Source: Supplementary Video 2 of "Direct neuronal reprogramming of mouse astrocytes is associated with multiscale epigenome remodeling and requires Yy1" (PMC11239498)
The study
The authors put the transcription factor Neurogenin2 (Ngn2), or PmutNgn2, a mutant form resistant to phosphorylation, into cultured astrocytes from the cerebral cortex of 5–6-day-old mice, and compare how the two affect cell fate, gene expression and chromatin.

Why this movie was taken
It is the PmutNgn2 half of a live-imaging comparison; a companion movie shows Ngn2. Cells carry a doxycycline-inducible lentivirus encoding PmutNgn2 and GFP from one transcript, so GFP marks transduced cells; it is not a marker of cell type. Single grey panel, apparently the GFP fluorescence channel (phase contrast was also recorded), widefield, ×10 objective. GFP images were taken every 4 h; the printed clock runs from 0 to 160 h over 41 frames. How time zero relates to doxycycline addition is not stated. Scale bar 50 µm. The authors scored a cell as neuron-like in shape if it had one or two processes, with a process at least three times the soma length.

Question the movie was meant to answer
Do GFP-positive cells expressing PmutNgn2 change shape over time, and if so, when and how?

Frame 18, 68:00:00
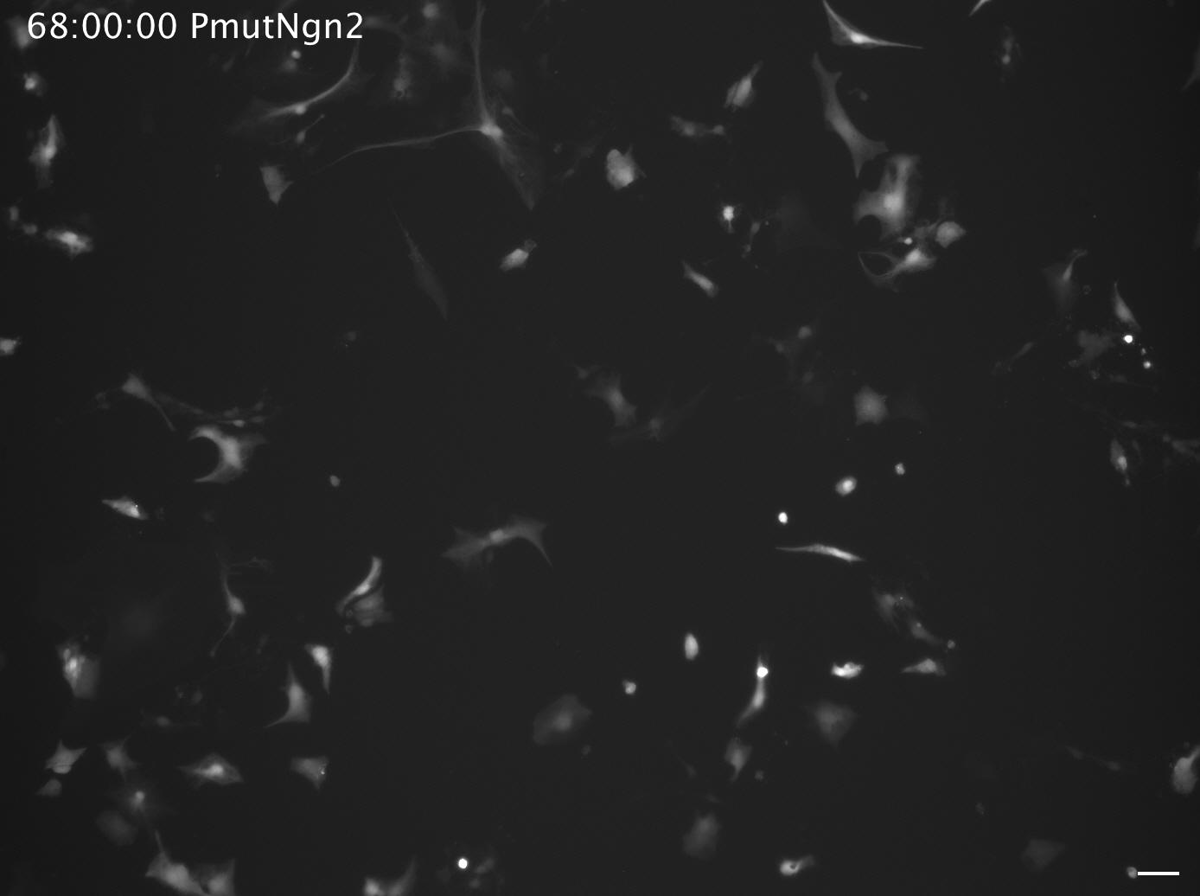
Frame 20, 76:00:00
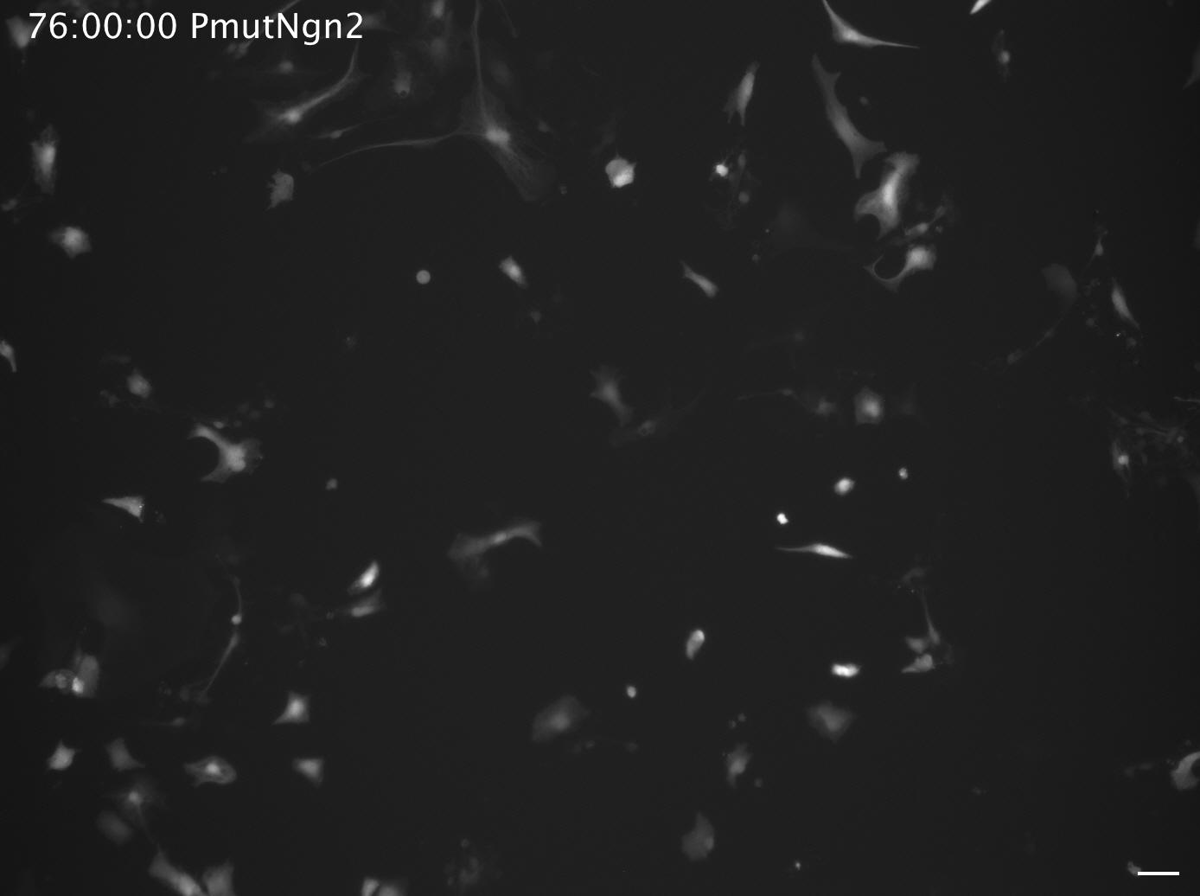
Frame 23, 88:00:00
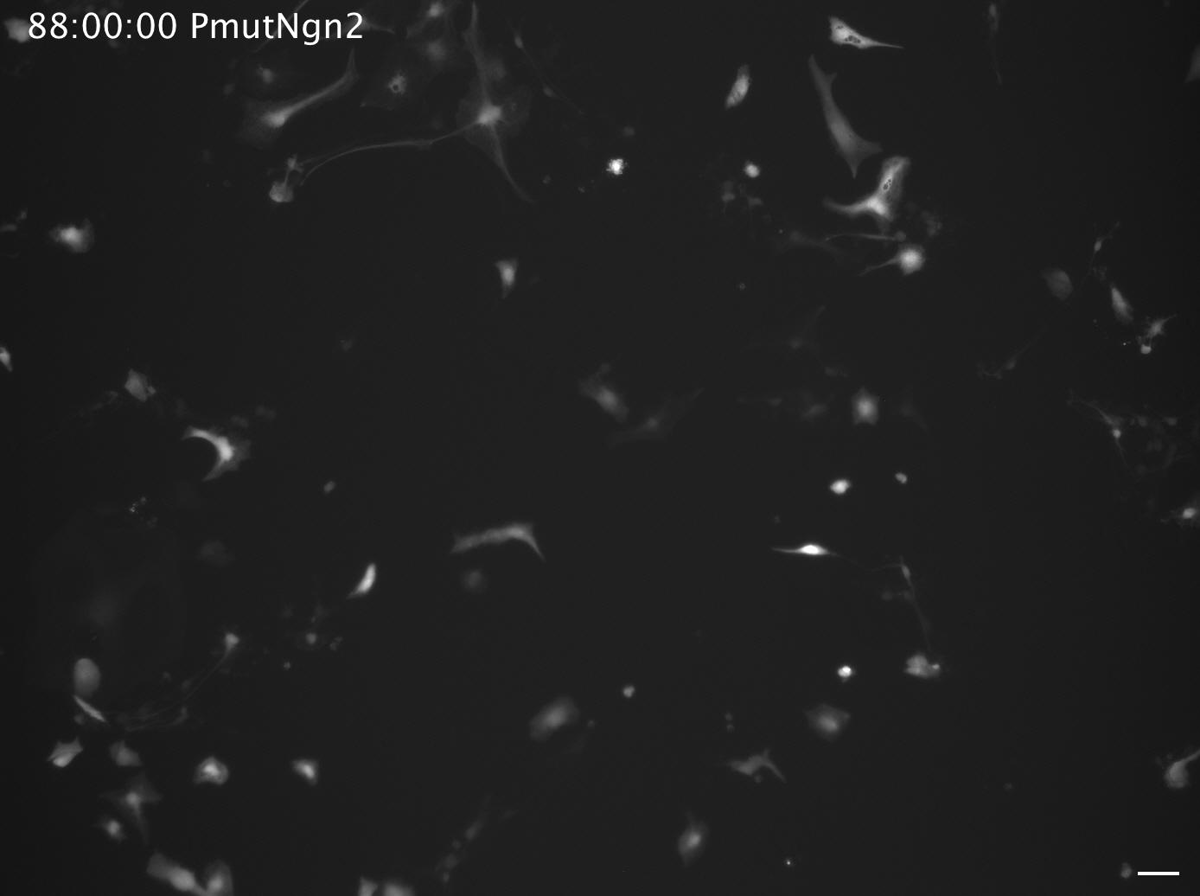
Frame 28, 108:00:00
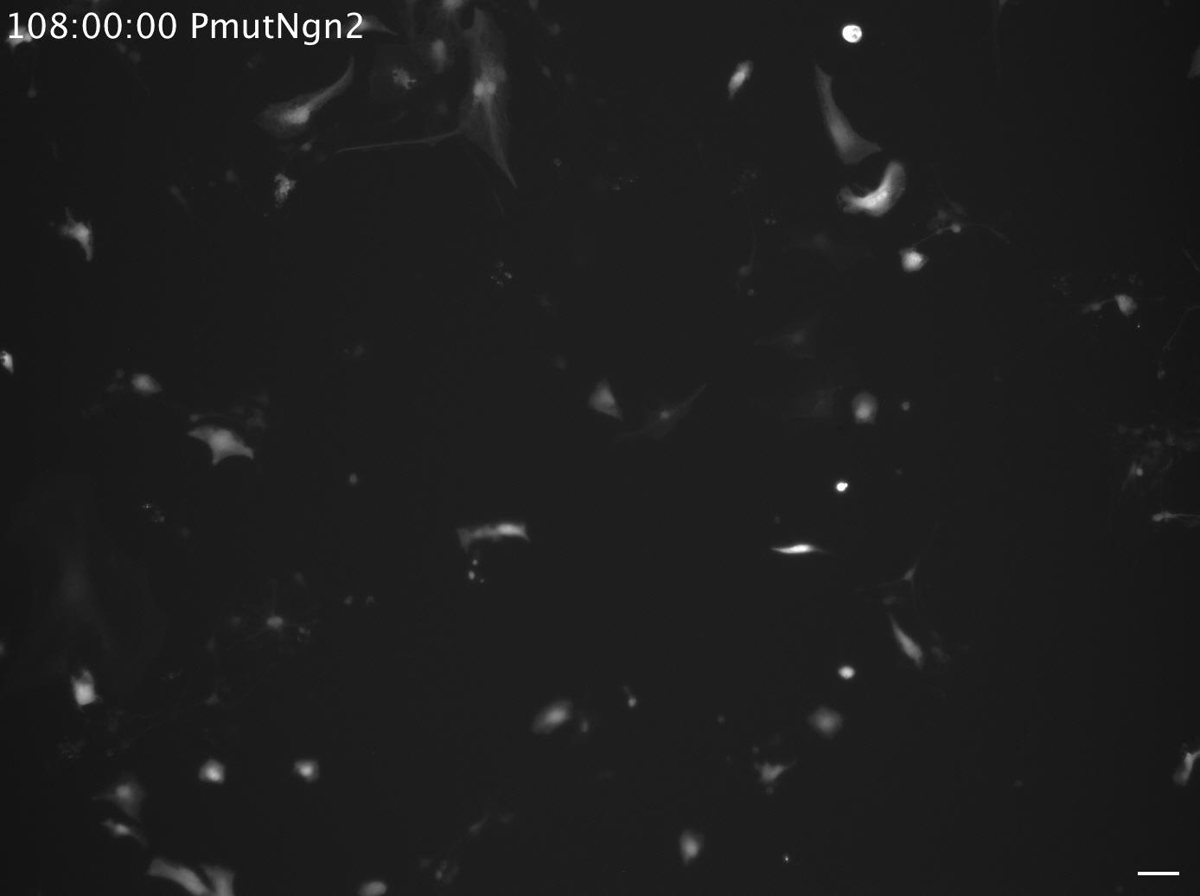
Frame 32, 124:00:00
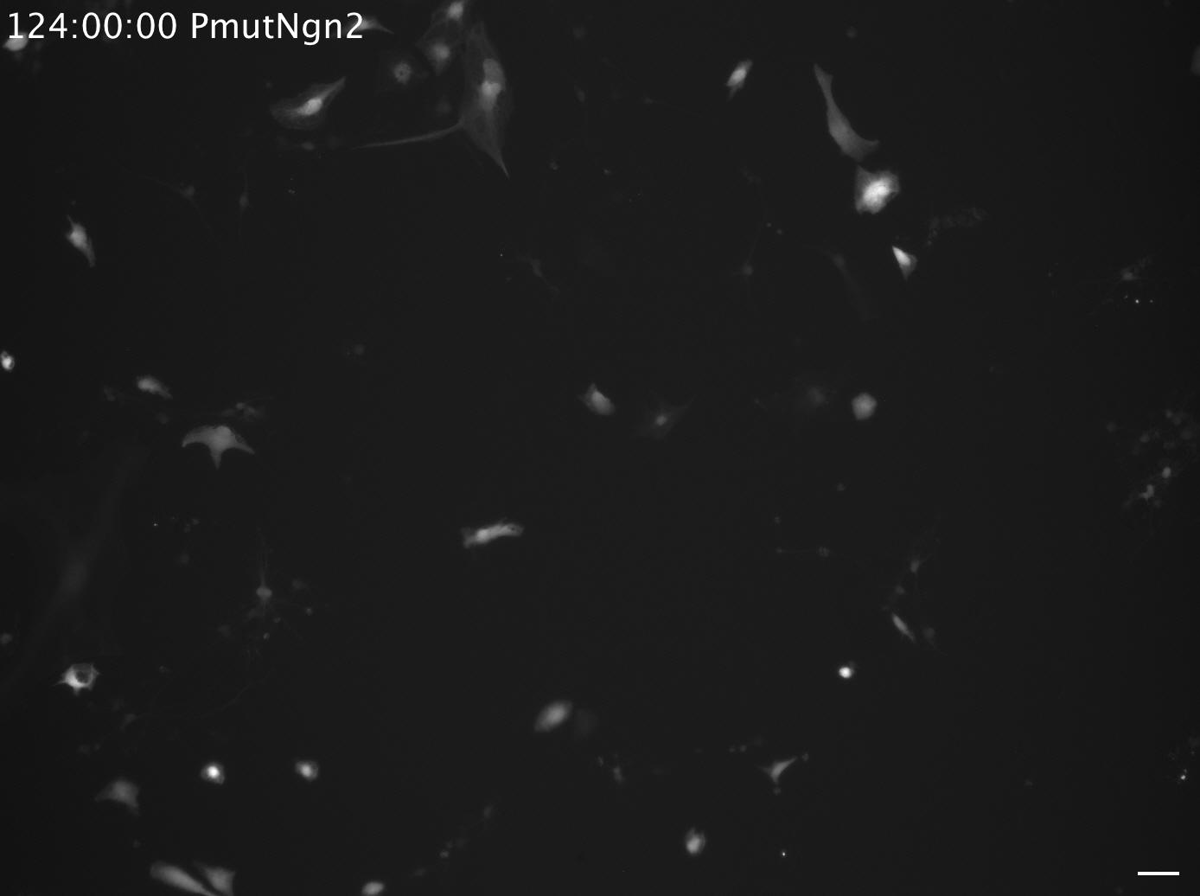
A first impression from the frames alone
A neuron-like cell migrates while bipolar or unipolar, then stops and becomes multipolar. Seen: the cell is bipolar at 68-76 h and unipolar by 84-88 h. Between about 88 and 104 h its soma moves roughly 50 µm away from the long process. Several fine processes then radiate from it, and the soma stays within roughly 25 µm to 160 h. The notes record the shapes but do not link the multipolar switch to the end of migration. Known: newborn cortical projection neurons usually go from multipolar to bipolar before migrating, and Ngn2 promotes that step. This cell shows the opposite order, closer to a migrating neuron that settles and starts dendrites. Inference: the authors' one-or-two-process criterion would then drop a cell as it matures. A stellate glial or oligodendrocyte-like fate would look similar.

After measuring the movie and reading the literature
Reprogrammed cell grows many processes but keeps moving
One astrocyte-derived, neuron-like cell first has one or two long processes and later many thin ones, but its body goes on moving for at least 40 hours afterwards, so 'migrate, then stop and branch' is not shown.

Two tests the claim needs cannot be run: no marker was stained on this cell, and 4 h frames cannot settle whether it is one cell or two. The speed test could be run and did not support the claim.

The shape change is there, in 1 of 4 tracked cells. A small bright soma carries about two processes at 64-80 h and 3-5 afterwards (mean 2.36 to 88 h, 4.39 from 92 h; blank areas 0.38), and is plainly radial from 104 h. A second PmutNgn2 cell looks similar, but its rise is small and not significant (p = 0.07), little more than the tracked Ngn2 cell shows (p = 0.06). A third stays near two.

Stopping is not there. Processes have multiplied by 92 h, yet the soma then moves 53 µm net to 104 h, 48 µm to 124 h and 52 µm to 144 h. Reference cells average 1-4 µm per step. The soma ends close to its 104 h position because it loops. Process count and speed are unrelated frame by frame. Some numbers go the other way: steps fall by about a third, the last 16 h are slowest, and after drift correction the best split, at 144 h, is borderline (p = 0.05-0.09). A halving would probably have been detected (78% power); a 30% fall would not (38%). A late slowing is therefore possible, but it comes about two days after branching and does not mark the switch.

The 'opposite order' is uncertain. A branched cell lies just above at 60 h; if it is the same cell, branched came first. A second body at 72-80 h and a two-lobed soma later leave two adhering cells as a serious rival.

The source paper already pictures what appears to be this cell, bipolar then radial, in Fig. 1i, and reports more complex PmutNgn2 neurites. I found no mention there of a shape switch or of migration. Live conversion is scored at first acquisition of the shape, so later branching cannot drop a live-scored cell. Loss from fixed day 7 counts is possible but untested; Fig. 1c,d did not settle it.

Bipolar migration, stopping and branching is known in newborn olfactory bulb neurons, multipolar cortical neurons move at 2-4 µm/h, and Neurog2 astroglia forming several neurites are known. What remains is ordinary neurite elaboration in one still motile cell; its cause was not tested.

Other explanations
(a) Two adhering cells or overlapping neurites, about 25%. For: two bodies at 72-80 h, two-lobed soma later, dim small cells and a fascicle nearby. Against: dip resolved in 1 of 25 frames. Brightness is undecided: soma flux rises from about 7,100-7,300 at 72-76 h to 12,168 at 84 h, as a merger would give, but was already about 13,700 at 64-68 h. A swelling ahead of the soma also occurs in saltatory nuclear movement (established knowledge).
(b) True migration-to-settling switch, about 12%. For: slower last 16 h, drift-corrected p = 0.05-0.09 at 144 h. Against: this comes about 52 h after processes multiply at 92 h, there is no count-speed relation, and 0 of 2 cells stop at the switch.
(c) Stellate glial or oligodendrocyte-like fate, about 8%. For: radial fine processes, no marker. Against: small soma, long thin neurites, apparently arrowed in Fig. 1i. Not testable here.
(d) Stage drift: excluded as the cause of the motion. Exposure or focus: background falls at 124-136 h, which may alter faint processes, but the radial form precedes it.

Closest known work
Nearest: PMC11239498 (source, opened): same cell apparently pictured; no soma tracking found. Left as new: only a measurement, in one cell, that the soma keeps moving after processes multiply.
PMC2872647 (opened, passages): Neurog2 astroglia in time-lapse, conversion in about 4 days, MAP2 later; neurosphere-derived Neurog2 cells extend several MAP2 neurites. Same: elaboration. Differs: no process-speed link in the passages read.
PMC10393276 (opened, passages): newborn olfactory bulb neurons migrate bipolar, stop, then branch. This is the claimed order, so it is not novel for neurons. Differs: native interneurons, where stopping is established.
PMC4231986 (opened, passages): multipolar cortical neurons move erratically at 2-4 µm/h; our cell averages about 2.6 µm/h after 104 h. Differs: embryonic cortex.
PMC4682034 (abstract only): cortical neurons extend dendrites after terminal translocation.

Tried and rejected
Speed fall at the switch: four fixed splits and a best-split permutation, repeated with three drift corrections and a power check. None is below 0.05; the lowest is 0.052 at 144 h. Count-speed correlation: none. Cell A as a clean repeat: rejected, p = 0.07. Cell B as a repeat: rejected, about two processes throughout. Ngn2 long cell: 2.22 to 2.62, p = 0.06, speed 13.2 to 13.4 (badly tracked 108 h frame of a check left out). Its borderline rise is close to A's, so A is weak evidence. A right-hand cell becomes three-branched, then joins a clump (viewed only). An Ngn2 pair alternates between compact, branched and bipolar within 4-8 h (viewed only). Two-soma profile and flux tests undecided.

